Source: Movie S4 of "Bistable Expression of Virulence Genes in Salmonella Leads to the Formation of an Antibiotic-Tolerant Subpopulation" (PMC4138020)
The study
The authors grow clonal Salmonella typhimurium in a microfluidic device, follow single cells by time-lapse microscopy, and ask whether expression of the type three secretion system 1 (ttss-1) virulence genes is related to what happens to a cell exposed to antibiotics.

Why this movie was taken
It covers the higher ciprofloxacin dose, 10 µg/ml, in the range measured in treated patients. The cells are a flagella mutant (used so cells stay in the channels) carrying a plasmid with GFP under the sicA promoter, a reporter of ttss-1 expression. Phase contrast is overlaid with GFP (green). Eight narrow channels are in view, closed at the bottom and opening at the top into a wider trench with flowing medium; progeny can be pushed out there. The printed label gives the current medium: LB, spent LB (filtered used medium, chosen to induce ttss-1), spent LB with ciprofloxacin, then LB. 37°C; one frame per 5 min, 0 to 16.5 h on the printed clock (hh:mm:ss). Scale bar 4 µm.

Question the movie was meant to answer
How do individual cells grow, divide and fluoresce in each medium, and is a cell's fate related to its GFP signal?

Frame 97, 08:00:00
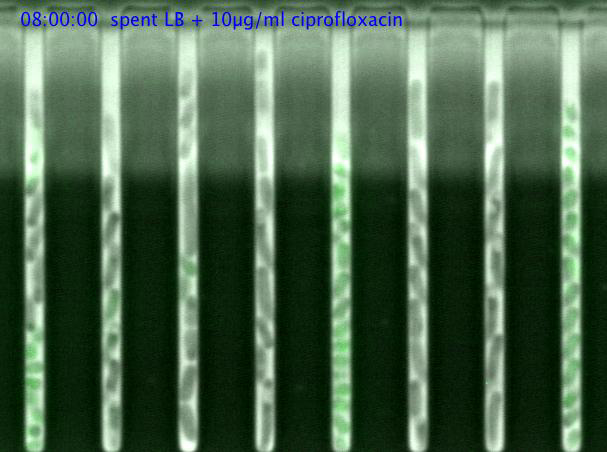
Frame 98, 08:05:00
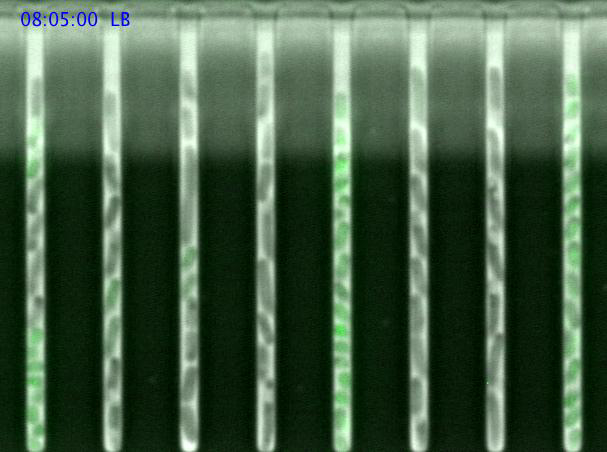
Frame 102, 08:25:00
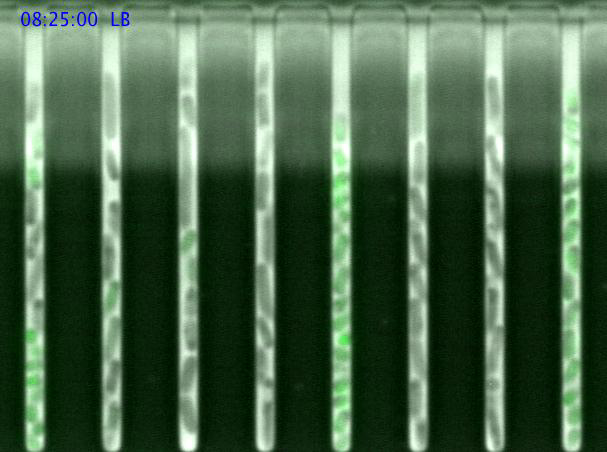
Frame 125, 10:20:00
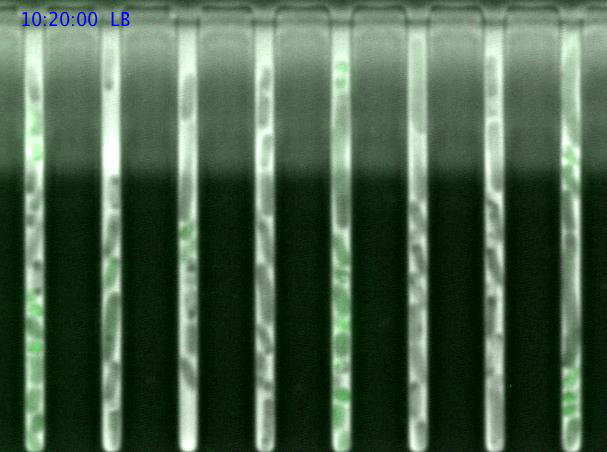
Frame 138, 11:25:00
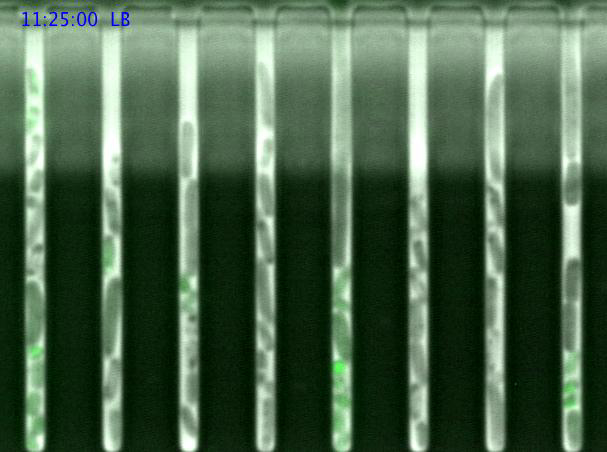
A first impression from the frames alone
Drug-condensed cell re-expands within one frame of LB return, grows, then never divides. Seen: the cell shrinks from about 4 to under 2 µm by 07:55, regains about 4 µm by 08:05, later reaches about 7.5 µm and broadens, then stays undivided to the end. Other condensed cells (second, fourth, seventh lineages) stay shrunken. Known: in E. coli, fluoroquinolone condensation is usually treated as a step toward death. Inference: condensation can be a reversible loss of turgor in a cell whose envelope still holds, so it is a poor death marker. One cell only, and overlapping neighbours could mimic part of the length change.

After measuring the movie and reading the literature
Shrunken drug-treated Salmonella cell re-swells, grows, never divides
One Salmonella cell (1 of 15 compared) that had visibly collapsed inside its slot during a high dose of ciprofloxacin swelled back to nearly its old size within five minutes of the return to fresh medium and then about doubled in length without ever dividing, although such collapse has been described in E. coli as irreversible.

This rests on one cell. Of 15 cells compared across the return from ciprofloxacin to LB, one re-expanded clearly; 13 kept their shape and one turned without lightening. There is no membrane dye or osmotic control, and no other movie at this dose to repeat it in.

For that cell the observation holds. It lies mid-way down the second channel and is weakly GFP-positive. The bright gaps around it were 4.5 µm apart at frame 79 and 2.8 µm at frame 80, leaving a pale cap in the vacated end of its slot. At frames 96-97 the body was about 1.3 µm long and unusually dark. In the first LB frame, 98, it refilled the slot to 4.0 µm and its brightness rose from 0.46 to 0.60, while its lower neighbours stayed at 0.51-0.54. The first reader missed the earlier contraction step but was right about the reversal. Gap spacing then rose to 8.4 µm by frame 143 at up to 0.36 doublings per hour, and the cell widened and never divided.

A protoplast that retracts and then refills a surviving envelope fits best. Rotation is disfavoured by channels about 1 µm high and by a contraction lasting many frames, though tilt may exaggerate the two darkest ones. Replacement by a neighbour is disfavoured by continuous cell order. GFP did not fall, but that signal is noisy. Envelope integrity, turgor and causation by LB are untested: the timing is one event in one frame, and the final collapse came only two frames earlier, so a spontaneous fluctuation is possible. The four other movies gave no clear repeat but offered few comparable cells.

The paper does not report it. Survival there means at least one division after drug removal, and Figure 2 plots only GFP and survival.

The nearest work, in E. coli, calls condensation irreversible; hypo-osmotic shock re-swelled about 10% of condensed ciprofloxacin-treated cells for minutes, without growth (PMC8055701). A minority re-swelling is therefore known, and so is growth without division, in 'failed persisters' (PMC10090945). What I did not find in print is the sequence: condensed, lastingly re-expanded, growing.

So this is a single-cell counterexample to irreversibility. It does not show that condensation is a poor death marker: nearly all dark, shortened cells stayed inert, and this one left no progeny. The test is to switch many condensed cells to drug-free medium of matched or lower osmolality, with an integrity dye and imaging every few seconds.

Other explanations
1. Tilt or rotation of the rod (about 20%). For: the end-on-like dark spot lasts two frames only; cells do reorient at the switch (one channel 7 cell did). Against: channels about 1 µm high (Figure S1) leave little room for a 2.5-4 µm rod to stand; the 79->80 contraction persisted to frame 95; the density returned to normal. Tilt may exaggerate the final step (2.6 to 1.3 µm).
2. Overlapping cells, or replacement by a neighbour (about 12%). For: limited resolution, crowded channel. Against: the GFP-bright cell above and dark cell below keep their places and GFP in the slot is continuous.
3. Focus, drift or encoding artefact (about 4%). Against: comparison cells keep shape and density across the same frames; sharpness 4.33 -> 4.11; later growth is gradual.
4. Real re-expansion, but spontaneous and not caused by LB (membrane repair or fluctuation): shares the observation and cannot be excluded. A mild hypo-osmotic step is suggested by graded outward displacement in other channels at 97->98 (e.g. channel 6: -1, -4, -6 px), but a flow disturbance fits equally.

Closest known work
PMC8055701 (opened), the nearest: E. coli, ciprofloxacin and kanamycin. Same: abrupt condensation. It states that condensed cells do not recover after washout; hypo-osmotic shock made about 10% of condensed ciprofloxacin-treated cells turgid for several minutes, then they reverted, with no continued growth. So a minority re-swelling is already known. Left as new: re-expansion held for over 8 h and followed by growth, in one Salmonella cell.
PMC10090945 (opened): 'failed persisters' grow and filament after a quinolone but never divide (about 16% of norfloxacin persisters, E. coli); explains the undivided growth; no condensed stage in the passages read.
PMC12074638 (opened) and PMC6414640 (opened): fluoroquinolone persisters filament in recovery and then divide; no condensation and recovery in the passages read.
PMC4138020 (source, opened): not described.

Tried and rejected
Threshold segmentation of the target often jumped to its neighbour; gap spacing was used instead. In the census the dark-body length measure ran into the window edges, including for the target, and detected nothing; only brightness and shape match are used. The census windows were placed by eye; channels 1, 5 and 8 are too crowded to include. A general swelling of all cells at the LB switch was suggested by graded displacement but gap positions jump as cells reorient, and cell shapes did not change. GFP totals by frame scatter widely (3,600-7,700), so GFP retention is weak evidence. S3 apparent reversals were sideways shifts. Channel 2 steps at frames 175-178 are whole-cell shifts. Searches for condensed antibiotic-treated bacteria that later regrow found no match.

